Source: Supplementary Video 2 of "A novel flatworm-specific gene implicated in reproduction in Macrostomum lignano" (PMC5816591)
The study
The authors pick genes of the free-living hermaphrodite flatworm M. lignano that have no human homologue and are enriched in proliferating cells, knock them down by soaking worms in double-stranded RNA (RNAi), and look for effects. This movie concerns one of them, Mlig020950, classed as germline-enriched.

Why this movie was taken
It shows live sperm cells from Mlig020950(RNAi) worms; Supplementary Video 1 is the companion movie of control sperm. It is a single-panel, unlabelled greyscale transmitted-light view with no fluorescent marker. The paper uses DIC for still images of sperm, but does not state the optics, preparation or length of RNAi treatment for this movie. The paper describes an M. lignano sperm cell as having a distal process (feeler), a head with a notch, bristles and nucleus, a shaft and a terminal brush. No clock or scale bar is printed; frame interval and scale are not given.

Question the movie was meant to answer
What shape do the sperm of these worms have, and how, if at all, do they move?

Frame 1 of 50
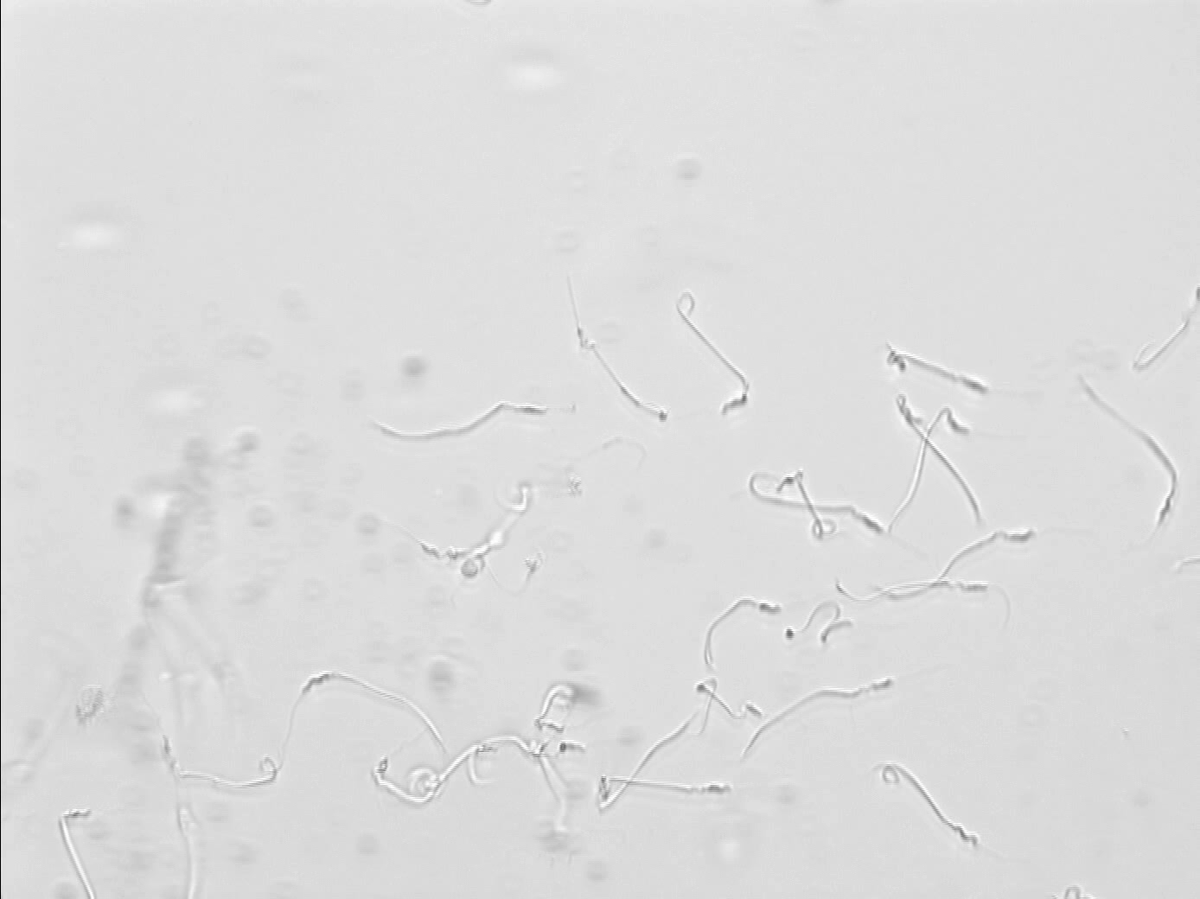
These are live sperm from *Macrostomum lignano*. Sperm of this worm have no free flagellum beating behind a compact head; the whole cell is a long thread with a feeler, a head carrying the nucleus and paired stiff bristles, a shaft and a terminal brush. In other work, normal sperm bend and undulate, probably through microtubules lying beneath the membrane. After mating, the feeler embeds in the lining of the partner's female antrum, and the bristles are thought to resist removal. Knocking down a germline-enriched gene therefore tests whether sperm are still built correctly during spermatogenesis, and whether they can still move.

The testes of these RNAi worms have still produced elongated, regionally differentiated sperm, most of them lying separately. Many have a long smooth portion, a dense, knobbly segment that is probably the nuclear region, and a much thinner filament beyond it. Which end is the feeler is uncertain without a control. Paired bristles are not evident at this resolution. Many cells are kinked, hooked or curled at one end, and a few carry rounded swellings, which could reflect faulty assembly, damage during release or, for the bends, a moment in normal bending. One frame cannot show whether they move.

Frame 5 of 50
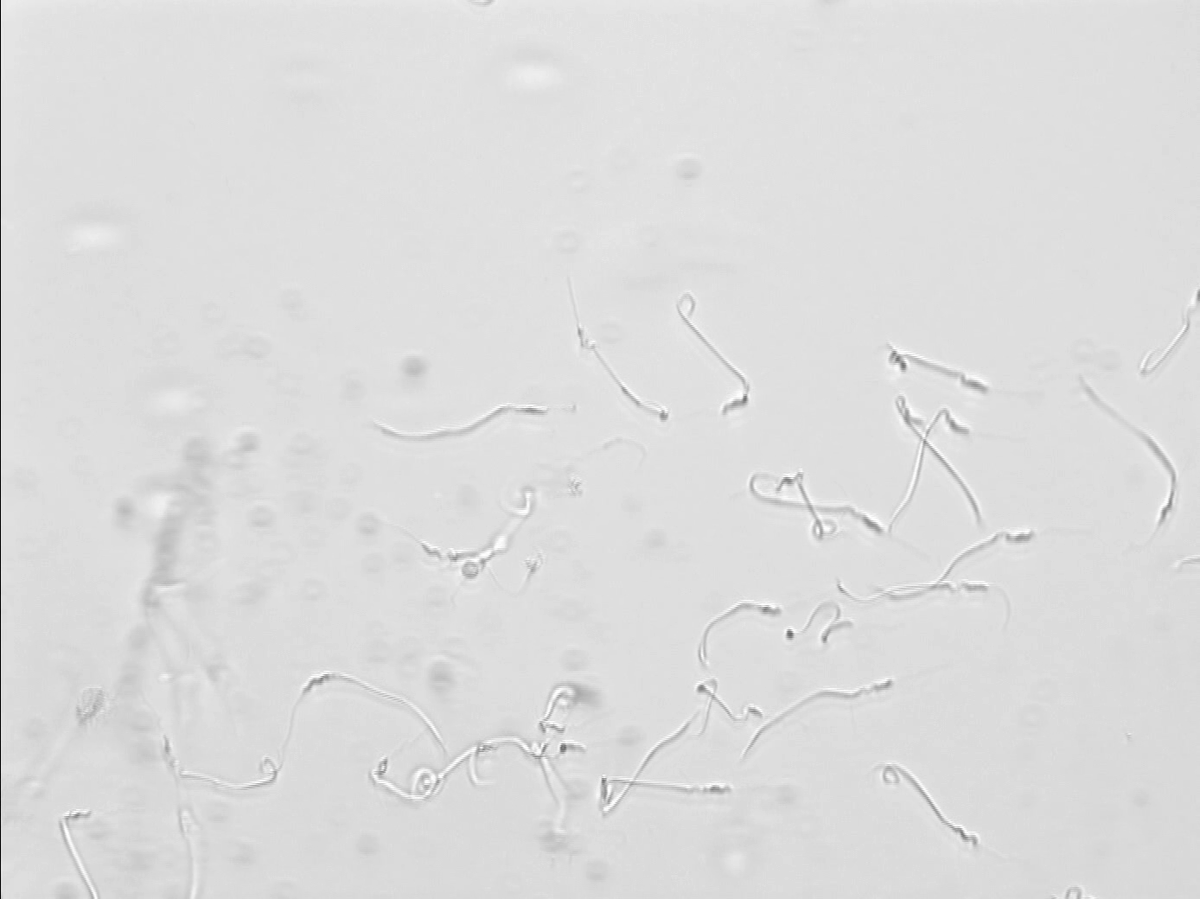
A few sperm bend weakly from the outset, while most neither travel nor change shape over this short stretch. The sperm at the far edge of the field is the most active: the kink where its smooth part approaches its dense segment opens and re-forms from one frame to the next, its shaft tilts more steeply and its terminal hook narrows. Another sperm, just above a crossing pair, sharpens the bend beside one dense segment. A curved sperm lower down swings its smooth end slightly, and a short bent one near it changes the angle of its dense tip. The isolated sperm with a looped smooth end keeps its bend and loop unchanged.

Reversing shape changes beside neighbours that stay fixed are not explained by simple drift of the whole preparation. Weak active bending, probably by sliding of the microtubules beneath the membrane, fits best, although local fluid movement on partly stuck cells could do something similar.

The hooks and end loops of most other cells persist, which makes a passing phase of a bending wave less likely for those cells, though the unknown frame interval limits this. Immobility alone cannot be blamed on the knockdown either: adhesion to the glass or damage during release could also hold sperm still.

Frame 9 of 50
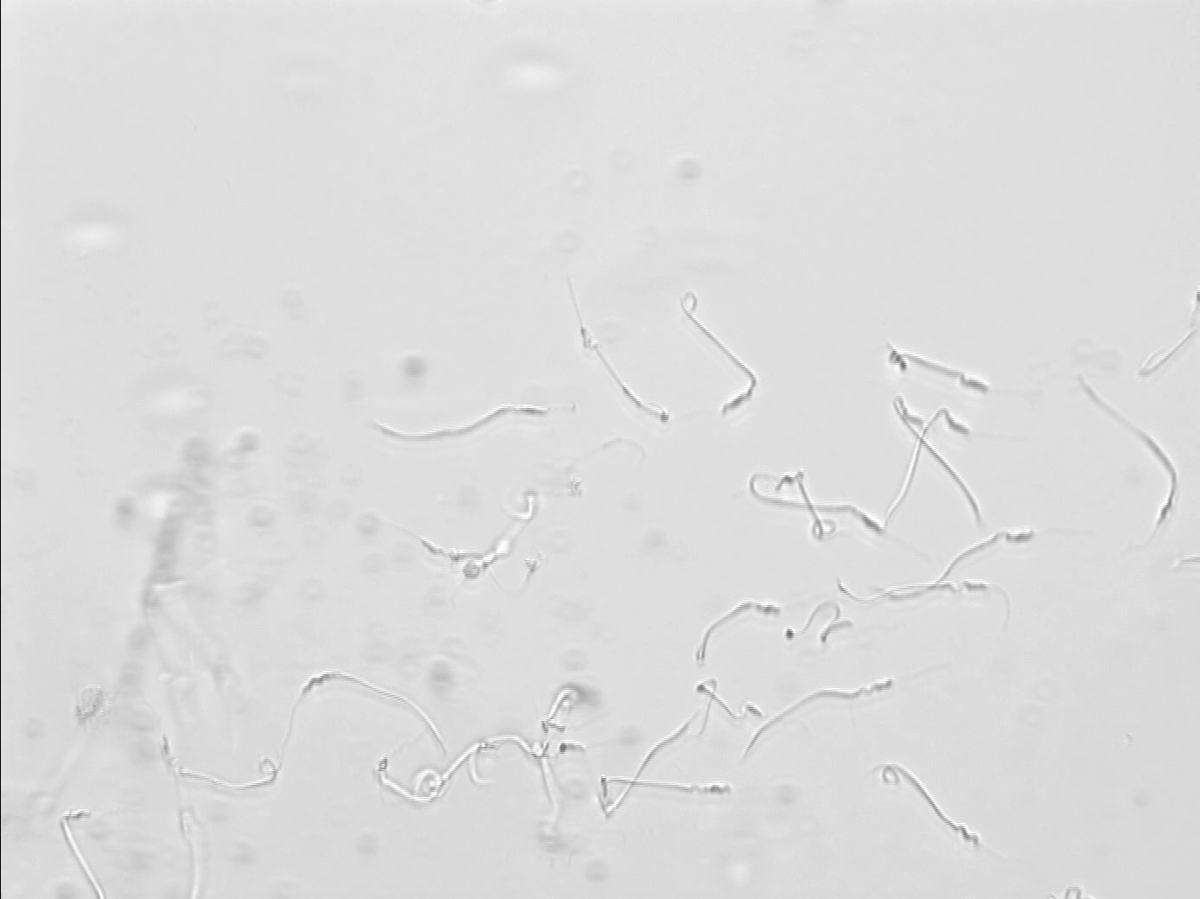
The sperm still make only local bends, and none swims. The sperm at the far edge of the field keeps flexing: the kink at its junction with the dense segment doubles into a short S-shape and then opens again, while its terminal hook stays narrow. The isolated sperm with a looped smooth end now shifts the bend beside its dense segment clearly outward, opening it into a rounder curve, while its loop and the tip of the dense segment stay almost in place. A curved sperm lower down carries its smooth end outward a little, with its dense end nearly fixed. Because different parts of separate cells move while close neighbours hold still, weak microtubule-driven bending remains the likeliest cause. The swollen, bent cell near the middle is different: since the start it has been sliding slowly sideways past its ringed neighbour without changing shape, which fits passive drift.

No bend visibly passes along a whole cell. The terminal loops and rounded swellings persist, so these look like lasting shapes over this stretch, not phases of a beat. Faulty assembly after the knockdown could explain both the shapes and the feeble movement, but so could damage or adhesion to the glass; the control movie is needed to decide.

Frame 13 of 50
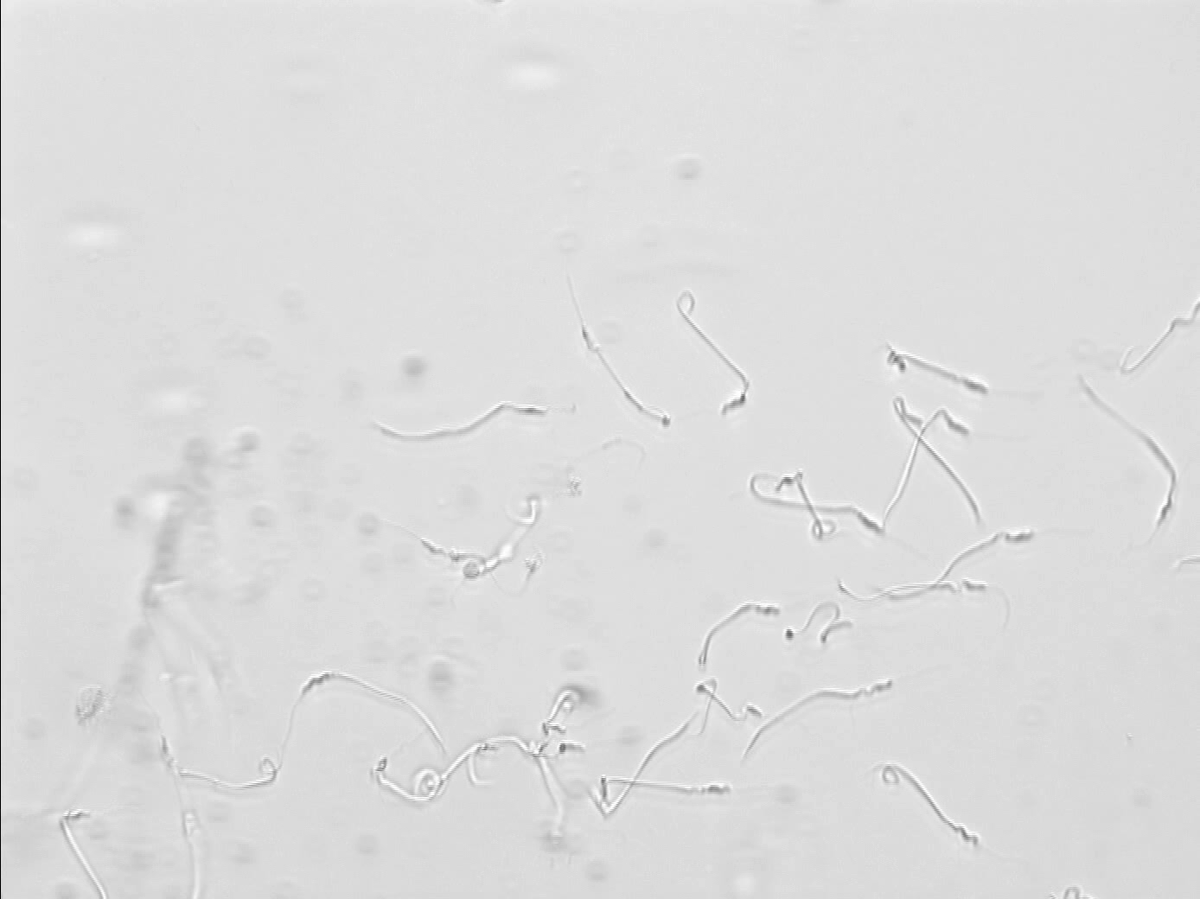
The sperm at the far edge of the field now shows the clearest movement so far. Its shaft first tilts more steeply and drops its hooked end; it then swings back toward level in a single frame, carrying the hooked end further into the field, while a sharp S-shaped kink forms beside the dense segment. The terminal hook opens wider than before. Because the cell changes shape as well as position, active bending is more likely than drift, but the edge cuts off part of it, so I cannot tell whether it has also travelled.

The isolated sperm with the looped end brings the bend beside its dense segment back inward to where it started, completing one out-and-back bend, with the tip of that segment nearly fixed. This weak back-and-forth flexing suggests that its motile machinery, probably the microtubules beneath the membrane, still works locally. In several cells, flexing centres on the junction with the dense segment, perhaps because a flexible region meets a stiffer one there.

Most other sperm keep their hooks, loops and swellings. No bend spreads along a whole cell, so the residual movement is feeble and produces no clear progress.

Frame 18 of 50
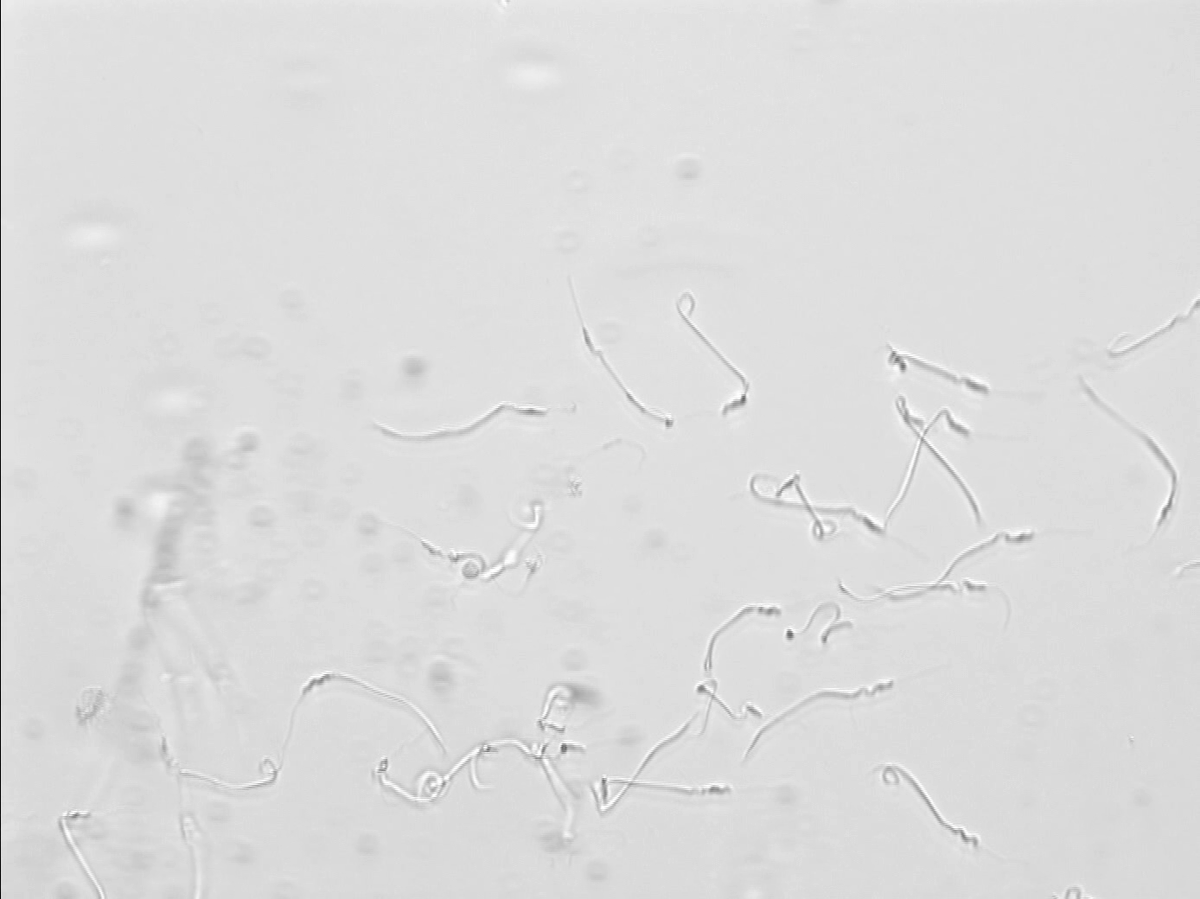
The sperm at the far edge of the field keeps flexing. Its smooth part swings nearly level, tilts back steeply and then partly flattens again. The kink beside its dense segment straightens almost completely during the steep pose, when the terminal hook closes against the shaft; by the end the hook has reopened and a shallow kink is back. Repeated reversals while its neighbours lie still argue further for active bending, probably by microtubules beneath the membrane, over passive drift. The cell changes its pose without clear progress, though the field edge still hides part of it.

Other movements are smaller. The curved sperm of the lower group draws its smooth end slowly inward with its dense end fixed. In the hooked pair nearer the crossing sperm, one cell swings its folded dense segment downward within about a frame and then holds it there. The swollen, bent cell, still drifting sideways without changing shape, has now come clear of its ringed neighbour.

Most other sperm, including the isolated looped one that flexed earlier, hold their shape. Activity therefore seems uneven between cells and possibly intermittent within a cell, which would fit residual motility, but varying adhesion to the glass could produce the same pattern.

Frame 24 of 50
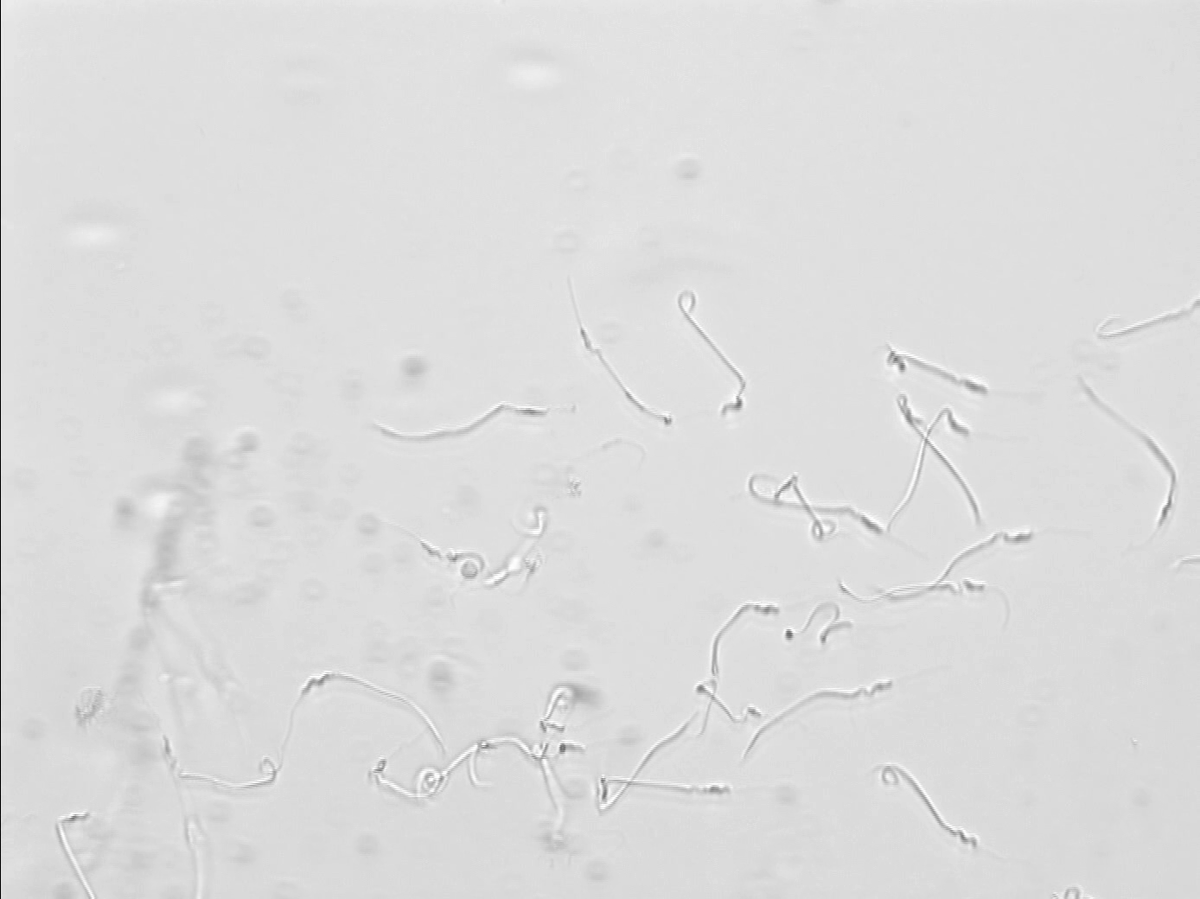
The sperm at the far edge of the field remains the most active cell. Its smooth part first tilts more steeply, then swings back over several frames to its flattest angle of this stretch, and the hook at its end opens into a wider curve. Because the hook changes shape while the shaft swings, the cell is probably bending itself, not just pivoting in a current; adjacent sperm stay almost still.

Weaker flexing continues elsewhere. The curved sperm in the lower group shifts its smooth end and the bend by its dense segment, and the isolated looped sperm draws that bend slightly inward again after its quiet spell, with its terminal loop intact. This supports intermittent activity within a cell. A free end in the tangle also shifts, but may be pulled by its neighbours.

Most other sperm keep their hooks and swellings, and none clearly travels. Some bending machinery therefore seems to work, but whether knockdown or adhesion limits it remains unresolved.

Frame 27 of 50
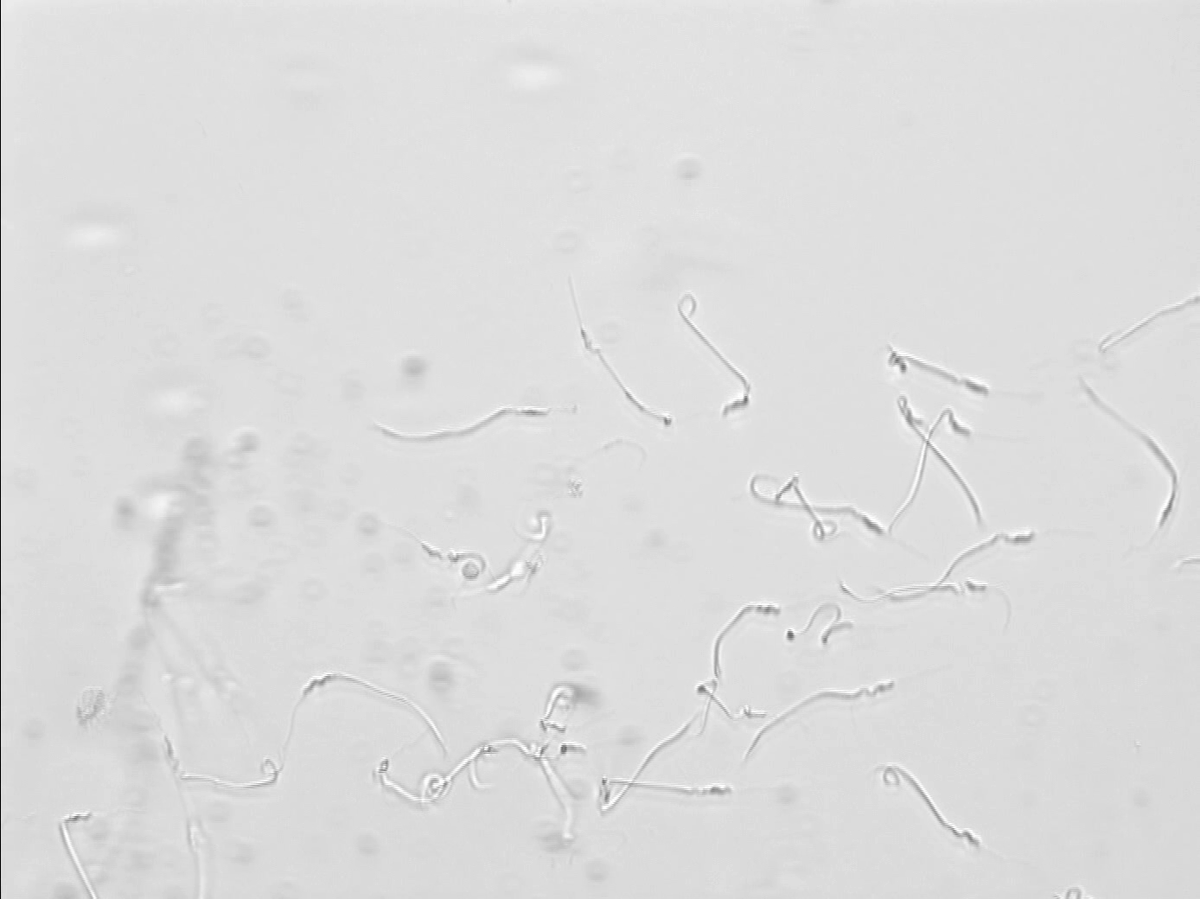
The sperm at the far edge of the field completes another back-and-forth bend. Its smooth part first swings nearly level, flatter than in the last stretch, with a sharp kink beside its dense segment. Over the next two frames it tilts steeply again, the kink opens, and the terminal hook closes until it lies almost against the shaft. Local bending at both ends of the smooth part fits active microtubule sliding better than passive pivoting, although the hook could also look narrower because the cell has rolled.

The isolated looped sperm moves the bend beside its dense segment outward again, reversing its last shift while its loop persists. In the lower group, the short bent sperm swings its dense tip into a flatter position. Both again flex at or near the dense segment, so this region may be where remaining force, or compliance, is concentrated.

Most other sperm hold their shape. The active cells repeatedly reverse local bends, but none clearly travels.

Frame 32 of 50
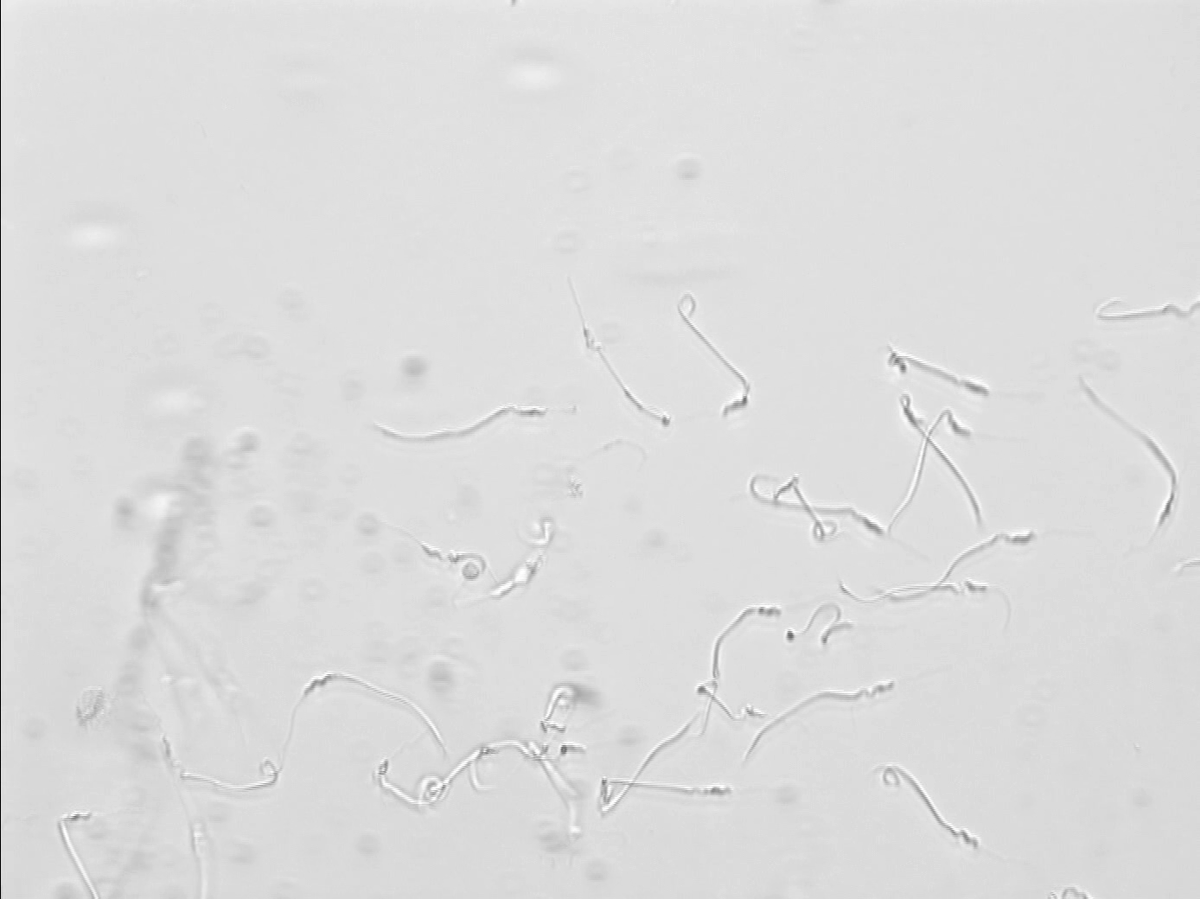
The sperm at the far edge of the field goes through further bending reversals. Its smooth part swings from steep to almost level, tilts partway back and levels again, while the terminal hook that had closed against the shaft reopens. Successive reversals around similar positions, beside a nearly still neighbour, fit a cell whose microtubules still produce bending force while something, perhaps adhesion, holds part of it in place. More of its dense segment now shows inside the field, with a wavy outline, but this could come from bending or rotation as easily as from a small displacement, so it is not evidence of swimming.

The short bent sperm in the lower group tips its dense end out of its flatter position, reversing its last shift. The isolated looped sperm is quiet again, which supports intermittent activity. At the lower edge, slightly more of a curled cell comes into view, too little to tell bending from drift.

Most other sperm keep their hooks and swellings, and none clearly travels. Motility persists locally, but its link to the knockdown remains unresolved.

